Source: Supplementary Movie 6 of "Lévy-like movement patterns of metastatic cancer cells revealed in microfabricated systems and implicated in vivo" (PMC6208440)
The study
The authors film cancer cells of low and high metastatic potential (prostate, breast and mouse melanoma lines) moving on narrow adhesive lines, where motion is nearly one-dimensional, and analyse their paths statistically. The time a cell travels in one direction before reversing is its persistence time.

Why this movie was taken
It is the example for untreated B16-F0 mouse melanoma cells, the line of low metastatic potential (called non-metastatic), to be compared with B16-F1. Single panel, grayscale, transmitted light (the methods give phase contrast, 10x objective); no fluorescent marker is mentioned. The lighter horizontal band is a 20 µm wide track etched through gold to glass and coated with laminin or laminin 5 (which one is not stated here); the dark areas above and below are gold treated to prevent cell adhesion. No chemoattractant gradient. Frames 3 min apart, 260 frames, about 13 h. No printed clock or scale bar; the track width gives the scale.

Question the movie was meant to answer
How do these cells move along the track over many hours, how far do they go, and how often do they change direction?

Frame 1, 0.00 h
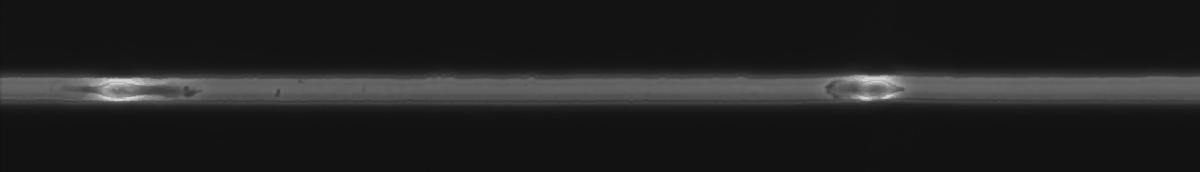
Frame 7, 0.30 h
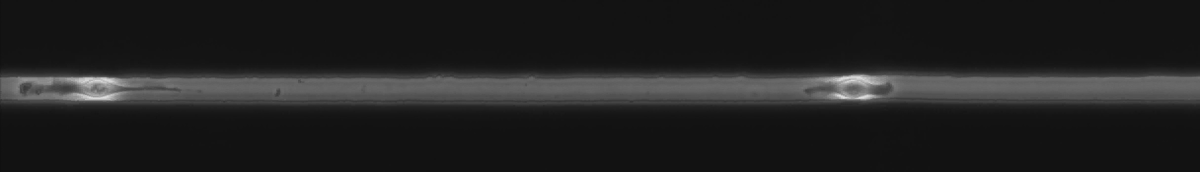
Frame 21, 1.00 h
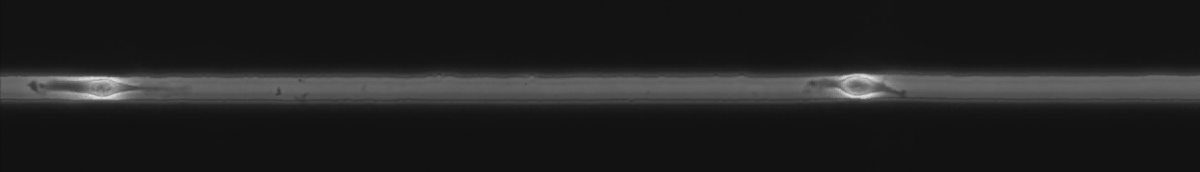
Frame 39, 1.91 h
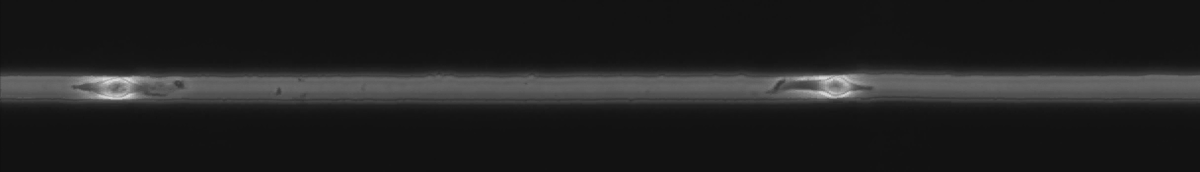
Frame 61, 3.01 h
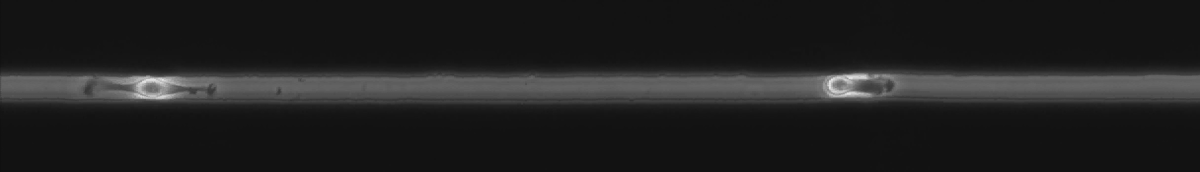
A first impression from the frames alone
The neighbour-side foot keeps returning to the same short stretch of track even as the body drifts away. Over the first 7 h the longer cell repeatedly re-extends its neighbour-side foot to roughly the same 15-20 µm stretch of track (sampled near 0, 1.1, 1.5, 2.2, 3.0, 4.8-5.2, 5.8-6.3 and 7.0 h). In these frames it never clearly passes that stretch, although laminin track lies open ahead. Meanwhile the body moves about 50 µm away between about 3.0 and 7.0 h, so the body-to-tip distance roughly doubles (about 43 to 90 µm) while the outer limit hardly moves. If the limit were only how far a cell can reach, the tip ceiling should follow the body. Inference: the cell re-extends along its own retraction fibres or matrix footprint, so track it has already visited is favoured over fresh track. Self-laid footprints that confine cells on lines are known in other cell types. This would offer an external, history-based explanation for frequent reversal, which my notes put down only to internal polarity competition. A local coating defect is the main rival.

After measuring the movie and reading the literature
One cell's arm kept stopping at one spot
In about six hours one melanoma cell stretched the same arm eight times to the same 20-micrometre stretch of track, even after its body had moved away, but its other arm followed the body, and nothing yet shows that the cell prefers track it has already visited.

The tests that would decide the proposed cause, fibre or matrix staining and fresh cells on conditioned tracks, cannot be run on this movie. What can be tested is where the tips stop.

The observation holds for one arm of one cell. All 8 of its maxima in the first 6 h lie within 20 µm (SD 5.7 µm) while the body at those moments varies by 15.9 µm; re-drawing the cell's own extension lengths gives a median of 22 µm (p 0.0005). The tip never goes beyond in 13 h. It retracted nearly fully in between, so this is not one stuck foot, although frames 115-144 are a single attached process.

The inference is not shown. Only 2 of 8 maxima combine a distant body with the old limit. In the first six the limit partly follows the body (slope 0.53), and if reach is re-drawn only within the early and late periods, p weakens to 0.014. The opposite arm of the same cell follows the body (slope 1.14, r 0.95) and does not return to track it had visited. After the tail let go, the right arm itself stopped about 30-45 µm short of its old limit on visited track.

Around frame 97 the whole cell also became longer, about 90 to 130 µm. A reach that grew, with the tail attached while the body moved off, would give most of the pattern. Why it lengthened is untested.

Signs of a trace are scant. A small dark foot with a barely visible link lies ahead of the process in frames 103-107 and 112-114, but frame averages show no fibre. No defect is visible, though laminin density cannot be seen.

Across three cells and six tips, one is strongly place-constant, two weakly (not after correction), three not. One PC-3 arm passed its earlier limit without slowing. No other B16-F0 movie was available.

The paper reports whole-cell paths and, for MDA-MB-231, protrusion direction, not tip limits. Footprint memory on lines is established in MDCK, Caco2 and RPE1 (PMC8257581); a review reports none for MDA-MB-231 (PMC11062138). What is left as new is small: a fixed endpoint of one arm.

I judge reach plus lengthening most likely (55%), short-range memory 30%, a hidden coating defect 10%, artefact 5%. The specific one-arm memory reading gets 20%.

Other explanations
(a) Short-range memory (residual foot, retraction fibre or deposited matrix), about 30%. For: p 0.0005, or 0.014 in the stricter test; a small foot ahead of the thick process with an almost invisible link in frames 103-107 and 112-114; fast regrowth in frame 112. Against: no fibre in frame averages; the left tip did not go back to visited track (limits 29, 22, 50, 84, 56 px after first reaching 7 px); after frame 165 the right tip stopped about 30-45 µm (173 and 152 px against 217 px) short of its former limit on visited track. The tests it needs, staining or interference reflection of fibres and matrix, and fresh cells on tracks from which cells were removed, cannot be run on this movie.
(b) Coating defect or obstacle near x 205-220 px, about 10%. Nothing visible in cell-free medians; nearest dust at about 278 and 300 px. Laminin density is invisible here, so not excluded.
(c) Measurement artefact, about 5%: drift, threshold and repeated frames checked.
(d) A signal from the neighbour: its near tip stays more than 500 px (about 350 µm) away; unlikely, not tested.

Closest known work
PMC8257581 (opened by passages) is nearest: MDCK, Caco2 and RPE1 cells on fibronectin lines leave long-lived footprints; MDCK cells run within visited track and reverse at its edge, extending it step by step, tested on conditioned substrates. Same: one-dimensional lines, previously visited boundary. Differs: whole-cell reversal, fibronectin, proof of deposit. Left as new here: only that one arm of one B16-F0 cell on laminin kept a fixed endpoint while the opposite arm followed the body.
PMC11062138 (opened by passages): review; memory effects occur mainly with strongly secreting cells on sparse coating and were not seen for MDA-MB-231 on 50-100 ng/cm2 fibronectin; describes both-ends-oscillating states and spontaneous state changes, which fit reach plus lengthening without memory.

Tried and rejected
Six tips of three cells were tested with the same null: 1 strong (long cell, right, p 0.0005), 2 weak that do not survive correction for six tests (neighbour right p 0.03 with slope 0.58 and uneven background; PC-3 left p 0.02), 3 negative (long cell left p 0.79; neighbour left p 0.998; PC-3 right p 0.84). The stricter 0.014 would not survive that correction either. The reader's refuting test 'crosses the earlier limit without slowing' was met once in PC-3 (right tip through 853 px in frames 38-46, about 3-8 px per frame); the neighbour's left tip paused near its earlier limit (754 px) at frames 216-224, then passed to 731 px: ambiguous. Late maxima alone (frames 104, 118, 189, 227): p 0.17. Discarded: a left-tip trace locked on the image edge (redone) and a failed PC-3 tracker (redone). No fibre found in averaged frames, but a fibre below 10x resolution would be missed, and no positive control for such a fibre exists here.

